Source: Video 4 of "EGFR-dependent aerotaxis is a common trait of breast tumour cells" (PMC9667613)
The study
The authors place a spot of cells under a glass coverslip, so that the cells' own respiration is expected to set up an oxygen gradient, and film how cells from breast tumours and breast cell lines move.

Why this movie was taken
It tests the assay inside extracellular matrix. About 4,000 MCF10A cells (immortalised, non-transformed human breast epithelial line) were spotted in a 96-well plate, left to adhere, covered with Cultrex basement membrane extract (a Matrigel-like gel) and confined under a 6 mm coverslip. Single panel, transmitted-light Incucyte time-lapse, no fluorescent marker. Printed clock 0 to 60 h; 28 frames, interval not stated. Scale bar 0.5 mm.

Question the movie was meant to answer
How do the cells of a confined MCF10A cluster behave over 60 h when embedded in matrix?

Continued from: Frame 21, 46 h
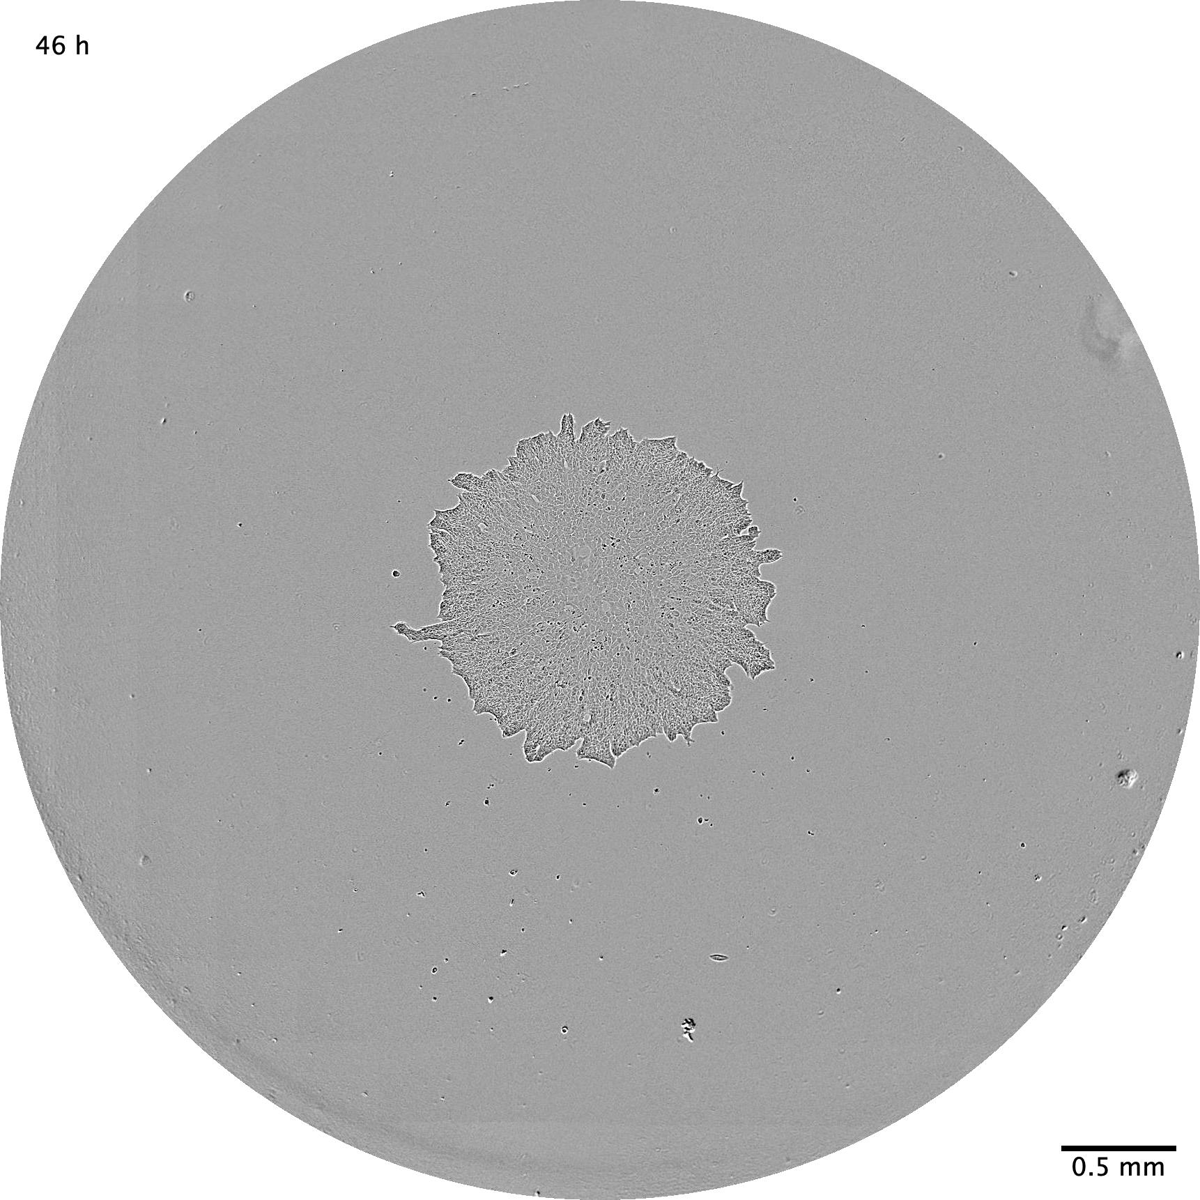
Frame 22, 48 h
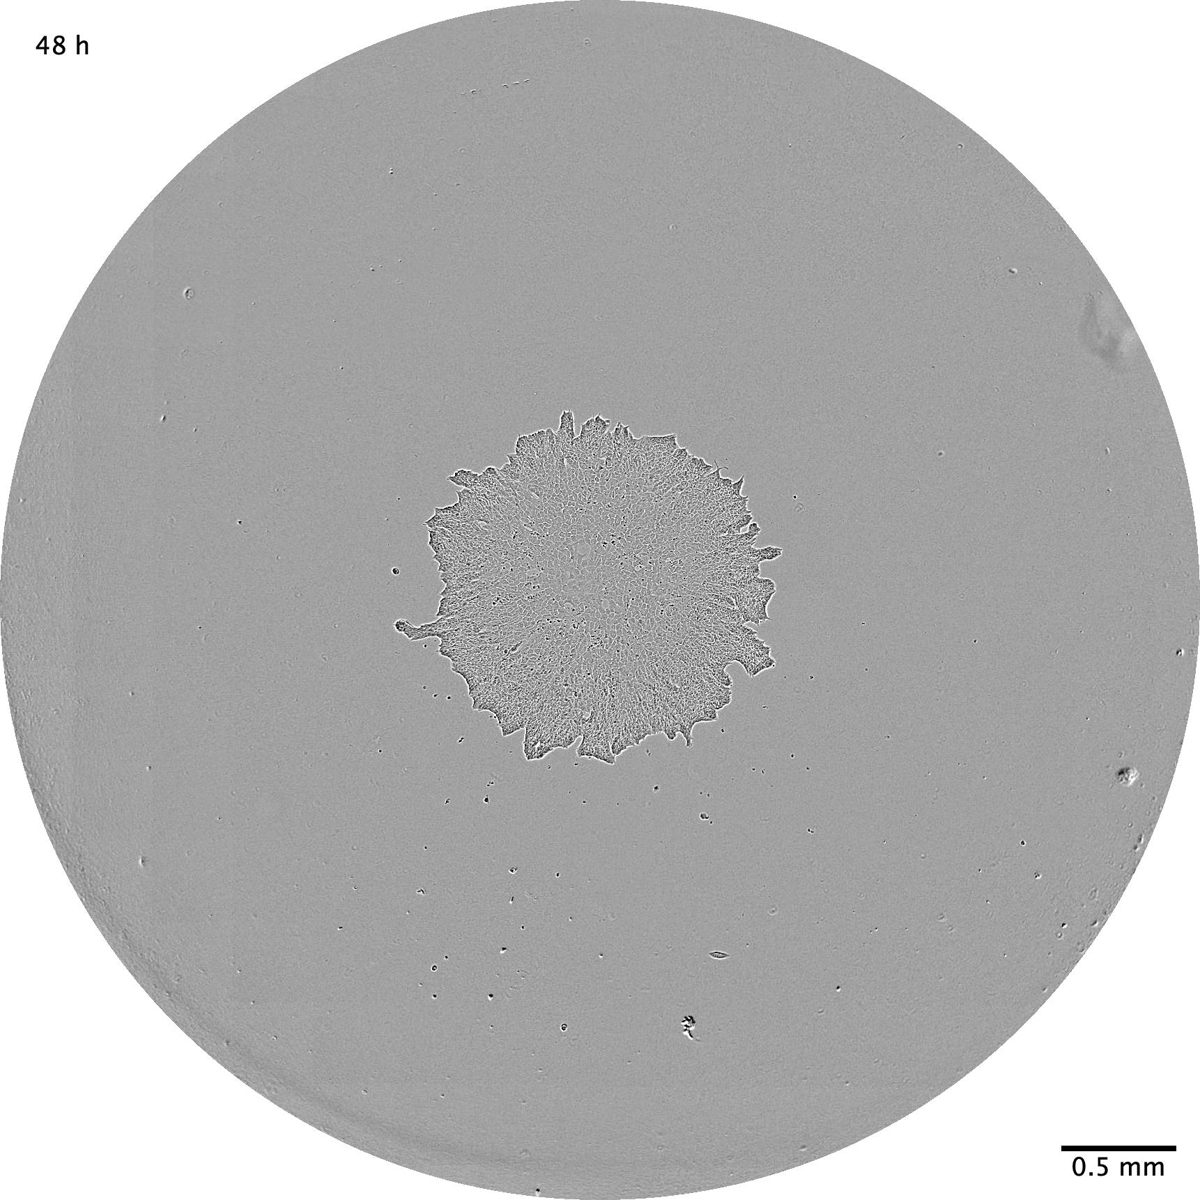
The MCF10A sheet's interior continues to settle while its rim remodels. Polygonal, cobblestone outlines are slightly clearer than at 46 h, and radial alignment remains mostly in the outer zone. That fits maturing junctions and lower tension away from the edge, but a small focus change could also sharpen the outlines. The smooth oval patches near the centre persist, so they are lasting structures.

At the rim, the recaptured outlier's end has gone from pointed to a rounder knob without reaching farther, so its outward gain by 46 h has paused; the leading cell has probably withdrawn a thin protrusion or rounded up. A fine, forked process now curves from the upper-right edge, and a small lower-right projection has lengthened by 10 to 20 µm, both probably actin-driven probing. The lowest window looks narrower and more irregular, as if cells are entering it.

The colony is about 1.5 mm across. Two hours at its usual pace would add only about 3 µm all round, too little to judge by eye, but its area is slightly larger, so the slow creep has not stopped. No cell visibly leaves, so there is still no dispersal to attribute to oxygen.

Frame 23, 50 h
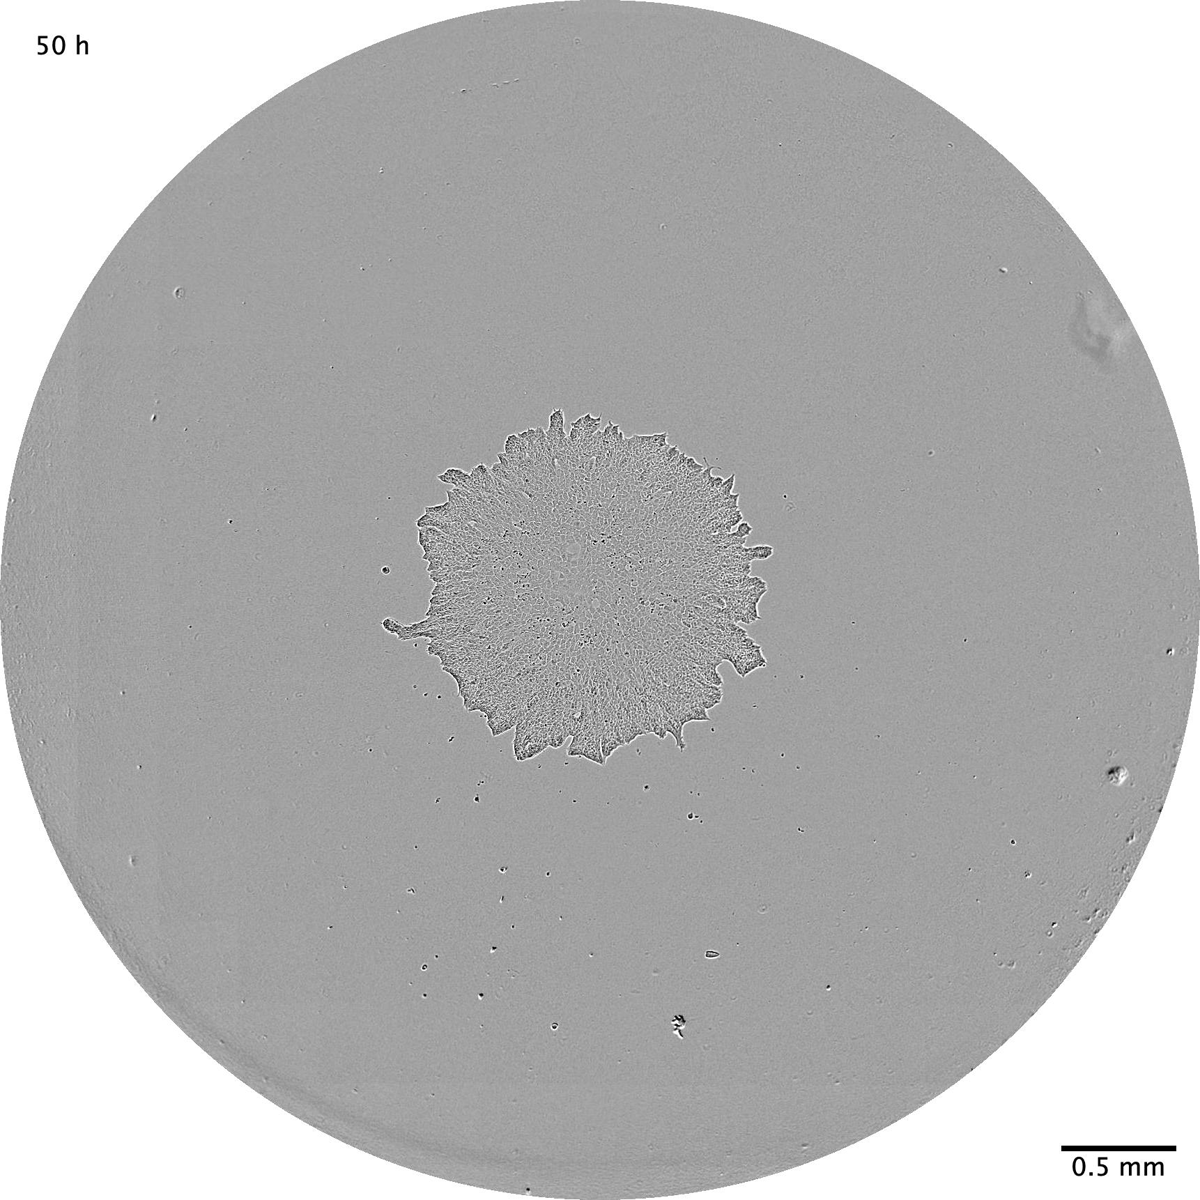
The MCF10A sheet reshapes individual protrusions while its boundary creeps on by a few micrometres. Once the sideways shift of the whole field is discounted, the colony is about 1.5 mm across and about 1% larger in area. The lower-right projection has lengthened by another 20 µm or so, which makes it one of the few places where outward growth shows clearly in two hours; the right-hand finger and most other tips change little.

The recaptured outlier's knob is slightly broader on its stalk, with about 10 µm of outward gain. Probably its end cell is spreading against the gel while contractile neighbours hold it back. The interior keeps its cobblestone outlines, and its cells hold their places from frame to frame better than they did earlier, so neighbours are probably exchanging less. The outer zone keeps its radial alignment.

Well below the colony, the isolated spindle-shaped cell has shortened into a blunter wedge, apparently by drawing in one tapered end. It is probably alive and retracting a protrusion, though early rounding before division or detachment is possible. It makes no clear outward move, and no cell leaves the sheet.

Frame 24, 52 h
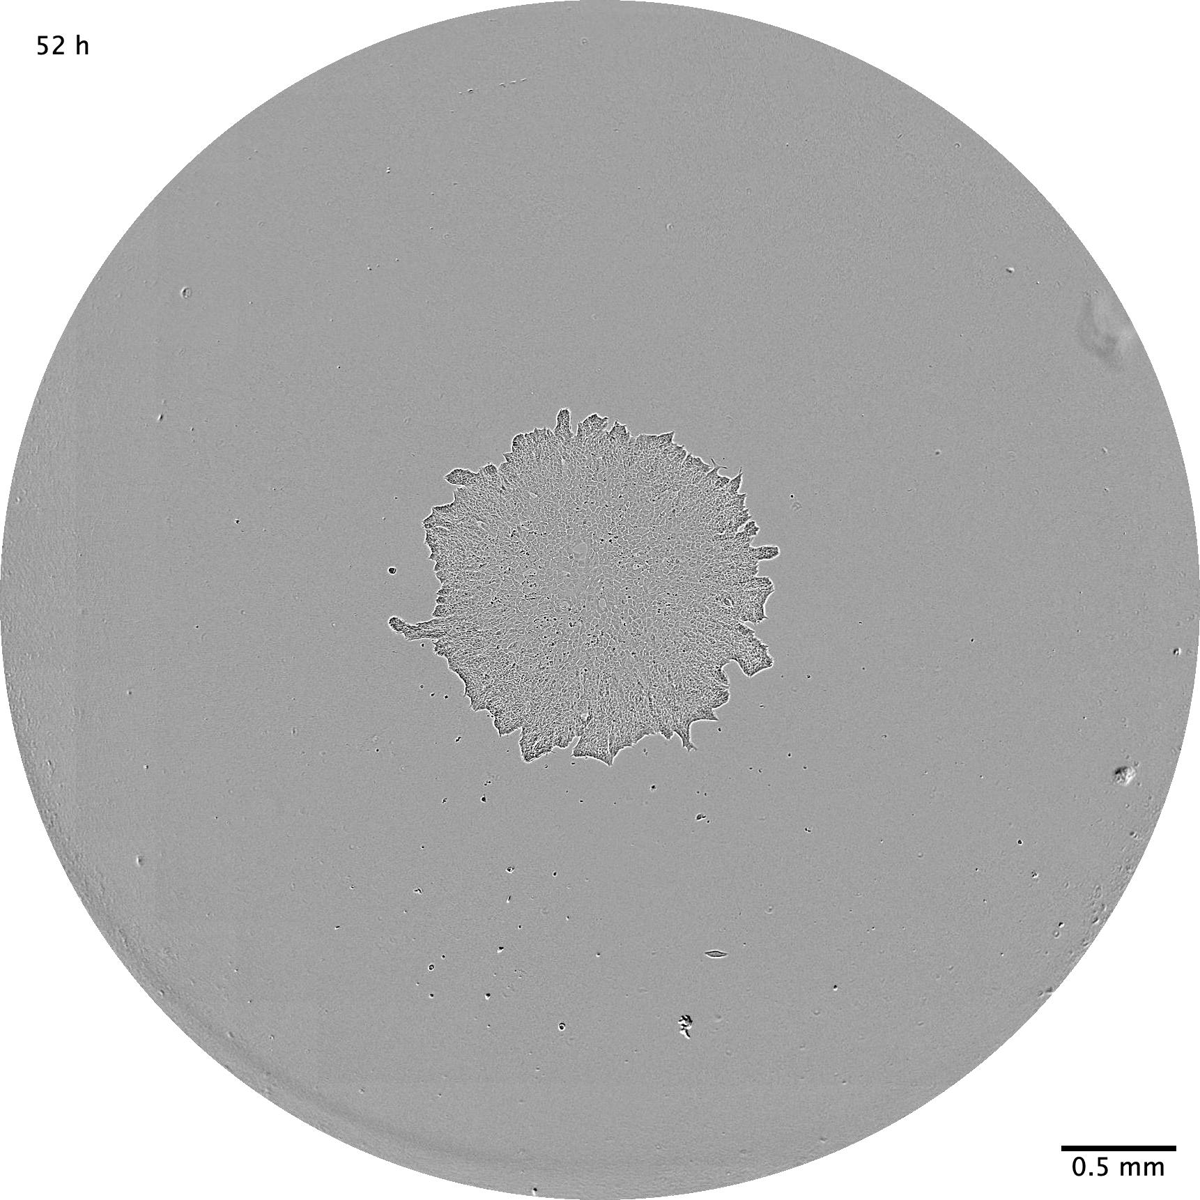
The MCF10A sheet shows little change in outline over these two hours, as expected for an edge that moves only 1 to 2 µm per hour. After the sideways shift of the whole field is discounted, its area is again slightly larger and the colony is about 1.5 mm across. The recaptured outlier's knob and the right-hand finger gain at most a few micrometres, so no finger has switched to faster migration. Probably outward pull, cohesion and gel resistance together set this slow pace.

Just above the right-hand finger, the rounded projection has become more angular and looks more continuous with the margin, as if its end cell is spreading and being incorporated, probably through cadherin contacts. The lowest window has narrowed slightly, which fits continued slow closure. Central cells keep clear cobblestone outlines.

Well below the colony, the isolated cell has re-extended from a wedge into a spindle roughly 100 µm long, nearly in place. This favours a reversible protrusion–retraction cycle over the rounding or detachment I allowed for at 50 h. It shows a living, adherent cell, but no oxygen-guided travel.

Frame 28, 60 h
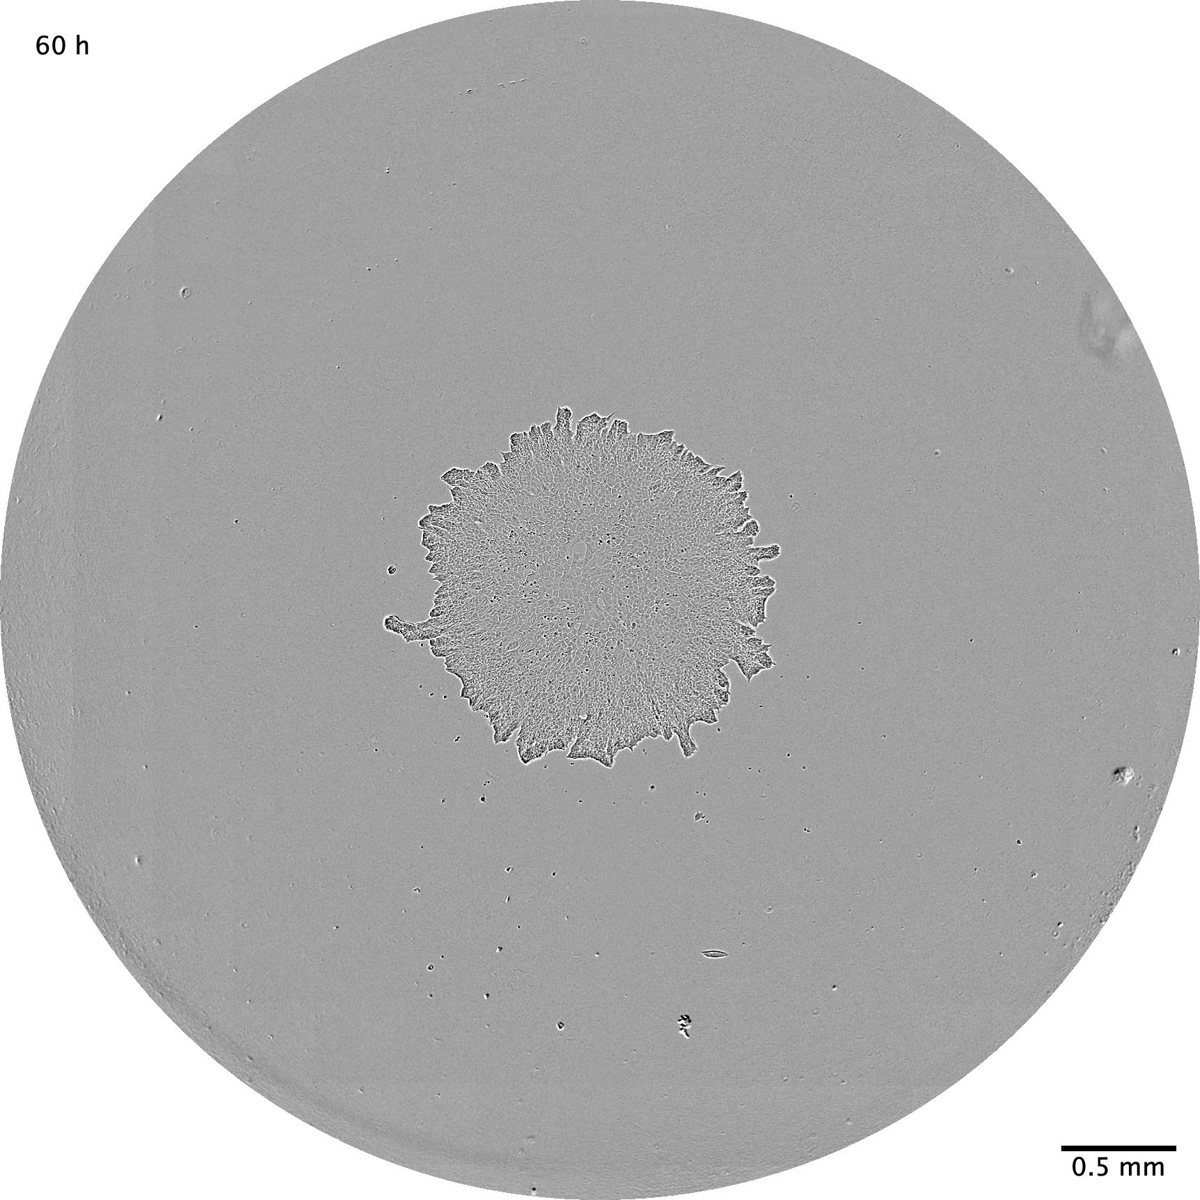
The MCF10A sheet ends the movie cohesive, more deeply scalloped and still creeping outward. From 52 to 60 h the rim gains about 13 µm all round, in the clefts as well as at the finger ends. Marginal cells keep sorting into blunt multicellular fingers. The lower-right point thickens and lengthens into a finger, the broad lobe to its right becomes notched, and the fine upper-right process is drawn in. The rim also looks darker than the sheet behind it, probably because cells there are thicker or more crowded against the gel. The recaptured outlier's stalk thickens and reaches 10 to 20 µm farther, so it remains part of the sheet.

The lowest window has dwindled to a small remnant after most of two days. Central cells keep their cobblestone pattern almost unchanged between frames, and the largest smooth oval near the centre is now about 90 µm long. The isolated spindle below stays in place.

Over 60 h the colony has widened from about 1.37 to 1.54 mm, roughly a quarter more area, nearly all of it since 12 h at a steady 1.6 to 1.7 µm per hour, and no cell has visibly escaped for good. In this matrix, cohesion dominates dispersal. Spreading, growth or a weak response to oxygen could each drive this creep, and gel resistance could restrain it; without oxygen measurements, the movie cannot separate them.

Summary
MCF10A cells grip their substrate and one another, so this colony behaves as a cohesive, probably contractile epithelium rather than a dispersing population. From 0 to 4 h, rounded cells probably flatten and neighbours link up, while the rim loosens into strands. By 12 h the strands have fused into one sheet with concave arcs strung between pointed tips, as expected if actomyosin pulls between anchored cells. Until then the colony does not grow. From 12 h its whole edge creeps outward at a steady 1.6 to 1.7 µm per hour, tips and clefts alike. By 20 to 26 h elongated cells run like spokes deep into the colony, so edge traction is probably transmitted inward through junctions. Windows inside the rim gradually close, and the advancing margin reaches and absorbs stray cells; one beyond the left tip stretches away at 26 h, probably after dividing, then joins the sheet by 34 to 38 h. From about 34 h the spokes fade from the inside outward, and by 46 to 48 h the centre looks cobblestone-like. By 60 h the rim is scalloped into blunt fingers. The colony widens from about 1.37 to 1.54 mm, roughly a quarter more area.

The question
The confined cluster stays together: it consolidates into a sheet, polarises radially, heals its gaps and expands slowly and steadily, without visible lasting escape. The movie answers this descriptive question clearly at colony scale (compare 0, 12, 20 and 60 h; 26 and 48 h show the outlier stretched, then incorporated). The paper's companion movies help with why. Confined MCF10A cells in liquid medium advance roughly 25 µm per hour over the first 12 to 18 h, and by 24 h their margin is breaking up and leaving the core. Published work ties such dispersal to self-made hypoxia and EGF receptor signalling (PMC6208388). Tumour cells in the same gel send out long strands and detached groups. So confinement can disperse MCF10A cells, and this gel can be invaded; the combination of gel and MCF10A is what stays cohesive. The movie cannot say whether the gel blocks movement, strengthens cohesion or weakens the oxygen gradient, because oxygen was not measured and no unconfined colony in gel is shown. Radial polarity fits free-edge traction as well as an oxygen cue. The companion file's invasive behaviour matches its own caption, which makes a swap unlikely.

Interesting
First, radial order rises, peaks at about 22 to 32 h and then retreats from the centre, while the edge advances at an unchanged speed. Over the same late period, interior cells hold their pattern better from frame to frame, and smooth ovals up to about 90 µm long appear near the centre. The interior seems to settle while the rim keeps moving, so deep spokes may not be needed for the advance. The change is fairly certain, though focus may contribute; the causes, including whether the ovals are fluid-filled domes, are guesses. Traction microscopy, E-cadherin and nuclear labels, and confocal sections would test them.

Second, the outer edge and the inner gaps are both slow: the lowest window, about 75 µm wide at 20 h, is still not fully closed at 60 h, while the outer rim gains about 80 µm in 48 h. A steady pace that is more than ten times slower than in liquid suggests a common brake, perhaps the gel, low oxygen or strong junctions. Softer gel, added oxygen and E-cadherin blockade would separate them.

Third, pointed tips become blunt, dark, probably thicker fingers, and the longest forms where the outlier joined; a smaller one at the upper right also ends where a stray body was absorbed. Captured cells may act as leaders or may have altered the matrix there. The association is visible, but it rests on two cases. Tracking labelled cells, placing cells beside the rim and inhibiting matrix proteases would test this.

